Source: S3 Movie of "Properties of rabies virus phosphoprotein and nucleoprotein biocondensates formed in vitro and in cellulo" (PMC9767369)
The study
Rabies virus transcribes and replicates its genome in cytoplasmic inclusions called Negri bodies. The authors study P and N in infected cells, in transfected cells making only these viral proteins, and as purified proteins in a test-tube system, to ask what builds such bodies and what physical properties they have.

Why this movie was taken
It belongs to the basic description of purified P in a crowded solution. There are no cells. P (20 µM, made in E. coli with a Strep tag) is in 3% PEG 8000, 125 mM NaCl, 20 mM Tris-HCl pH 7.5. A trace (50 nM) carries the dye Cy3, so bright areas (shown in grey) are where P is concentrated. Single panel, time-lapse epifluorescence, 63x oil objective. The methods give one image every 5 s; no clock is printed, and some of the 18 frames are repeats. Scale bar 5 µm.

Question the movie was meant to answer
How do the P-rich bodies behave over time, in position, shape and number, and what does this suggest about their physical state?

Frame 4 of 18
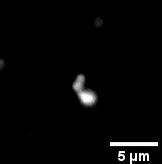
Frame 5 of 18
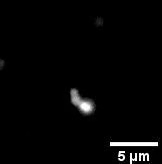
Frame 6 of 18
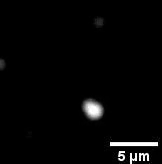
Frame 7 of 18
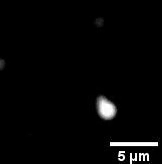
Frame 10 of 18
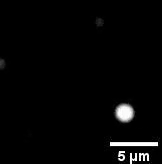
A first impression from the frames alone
Joined P droplets stay asymmetric for about 40 s instead of rounding into one sphere. Seen: a bright body with a thin extension (frames 4-5) is later oval, teardrop, nearly round, two-part again (frame 9, from the notes), circular (10), nubbed (11) and oval (12). A simple liquid droplet should not regrow a lobe after becoming spherical. Overall length was about 3.2 µm in frame 5 and 3.1 µm in frame 9, so there was little end-to-end retraction over about 20 s. Established: many protein condensates of this size fuse in about a second or less, and Negri bodies in cells fuse and round up. Inference: the P-only dense phase is very viscous, partly gelled or skinned, or touching droplets open only a limited bridge, while the tumbling composite appears round end-on. N, RNA or cell factors may be what makes the cellular bodies more fluid.

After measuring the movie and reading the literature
Touching rabies P droplets were not seen to round
In the two well-resolved joining events filmed, droplets of purified rabies phosphoprotein kept a lumpy shape for about 40 seconds while drifting and about 340 seconds on glass, although the paper says that fused droplets relax into spheres.

What cannot be tested comes first. These files hold no depth series, no two-colour mixing, no FRAP on the filmed droplets, and the passages read give no sample age. The shape record can be checked; its cause cannot.

Droplets of a simple liquid should merge into one sphere. In S3, the outline of one joined body swings between aspect ratios 2.5 and 1.03 over about 40 s. A two-sphere model recovers the same pair, about 1.8 and 1.2 µm, in 4 of 6 lobed or oval views from frame 6, and total light does not step up when the lobe returns. The simplest reading is a lasting dumbbell that turns and looks round end-on; this is inferred. Against it, two frames fit a different small body, lobe light varies, and three bodies in frames 4-5 later look like two, so some merging may have occurred.

In S2, the source of the paper's fusion panel, two drops become a teardrop within one 5 s step and stay at aspect ratio 1.24 for about 340 s, beside neighbours at 1.03-1.09. Near saturation the value drifts from 1.28 to 1.18; at a low threshold it rises. Slow rounding over several hundred seconds is therefore not excluded. A second, edge event is uninformative. So 2 of 2 well-resolved joining events fail to give a lasting sphere, a small number.

S1 shows persistence, not joining. A fixed threshold gave 15 of 76 non-round objects; a bleach-resistant test cut this to 9 of 76. Of the 9, 4 are steady, 3 rise as dim neighbours appear and 2 fall; none becomes round. Three light jumps with round outlines may be stacking or true rounding.

The paper says fusion is 'followed by relaxation into a bigger spherical structure', citing these movies, while Fig 4G itself shows a teardrop at 15 and 40 s. It reports slow FRAP and gelling after 3 h but does not link them to fusion. S2 Fig shows only protein purity.

The nearest viral precedent opened is metapneumovirus P with a mutant N, whose droplets adhere without completing fusion; FUS shows arrested coalescence. Negri bodies in cells round up readily. What is left as new is the case of rabies P alone, in movies cited for the opposite.

The first reader's list of viscous, gelled, skinned or bridge-limited droplets is reasonable as a class but cannot be narrowed here. The suggestion that N, RNA or cell factors add fluidity is untested, and slow, less spherical N0-P droplets argue against N alone. Decisive test: trapped two-colour pairs at known ages, with FRAP on the same droplets.

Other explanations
1. Very viscous but still relaxing liquid, perhaps an ageing sample. For: FRAP half-time ~100 s under 1 h, near none after 3 h; downward drifts at one S2 threshold and in 2 of 9 S1 bodies. Against: S2 is flat at thresholds 150-200 over 340 s. About 0.3; it lies inside the best reading as stated and cannot be separated from elastic arrest here.
2. Adhesion with no bridge (touching or stacked drops). For: f9 separation (1.33 µm) is close to the sum of radii (1.49 µm), a check. Against: S2 shortens about 1 µm in one frame to a smooth teardrop, though tilt or focus could mimic this. About 0.2; also means no rounding.
3. Pinning on glass. For: S1 and S2 bodies do not move. Against: the S3 cluster travels while two faint bodies stay fixed; landed single drops are round. About 0.15 as sole cause in S1/S2.
4. Full fusion, then a new droplet arrives in S3. Against: no light step at f9. For: lobe light and size vary. About 0.08.
5. Focus, saturation, repeated-frame artefact. Against: round controls in the same frames, and unsaturated S1. About 0.05.
Real rounding sought: none clear. In S1, 3 flux jumps leave round outlines (AR 1.04-1.19), probably stacking or passing haloes, but true rounding in these 3 is not excluded.

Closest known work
Nearest, opened at passages: PMC9239117 (HMPV): droplets of P with an RNA-binding-mutant N adhere, fail to complete fusion, called gel-like; HMPV P alone fuses. Differs in virus and in needing mutant N.
PMC9767369 (source, opened): same droplets, gels with age by FRAP, but claims rounding after fusion.
PMC8811844 (FUS, opened): arrested coalescence; same phenomenon, other protein.
PMC8924231 (simulation, opened): aspherical bodies when ageing outpaces coalescence.
PMC5498545 (opened): Negri bodies in cells 'readily fuse and round up'; P FRAP half-time ~5 s.
PMC8887900 (opened): BYSMV GFP-P droplets fuse in vitro.
PMC12589655 (opened): RABV P1/P3 droplets; no arrested fusion in passages read.
PMC8514506 (opened): fusion times 0.03-1.8 s at 3 µm radius.
PMC11788481 (abstract only): simulated arrest with slow stickers.
Left as new: only that rabies P alone shows this, in movies cited for the opposite.

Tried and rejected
S1 count of 15 of 76 at a fixed threshold: narrowed to 9 of 76 after a bleach-resistant test with 61 round controls; x341 y409 was a round drop beside a dim neighbour. New-droplet arrival in S3: no light step. S2 as a crop of S1: best match 0.66 and fields differ. S2 edge event: AR 1.32 at threshold 120, 1.10 at 200, drifting down 0.02-0.03 per 100 s, so uninformative and slightly against. Claim that no decay is measurable in S2: withdrawn, since it depends on threshold. f12 shape in a check was cut by my mask; replaced in a check.

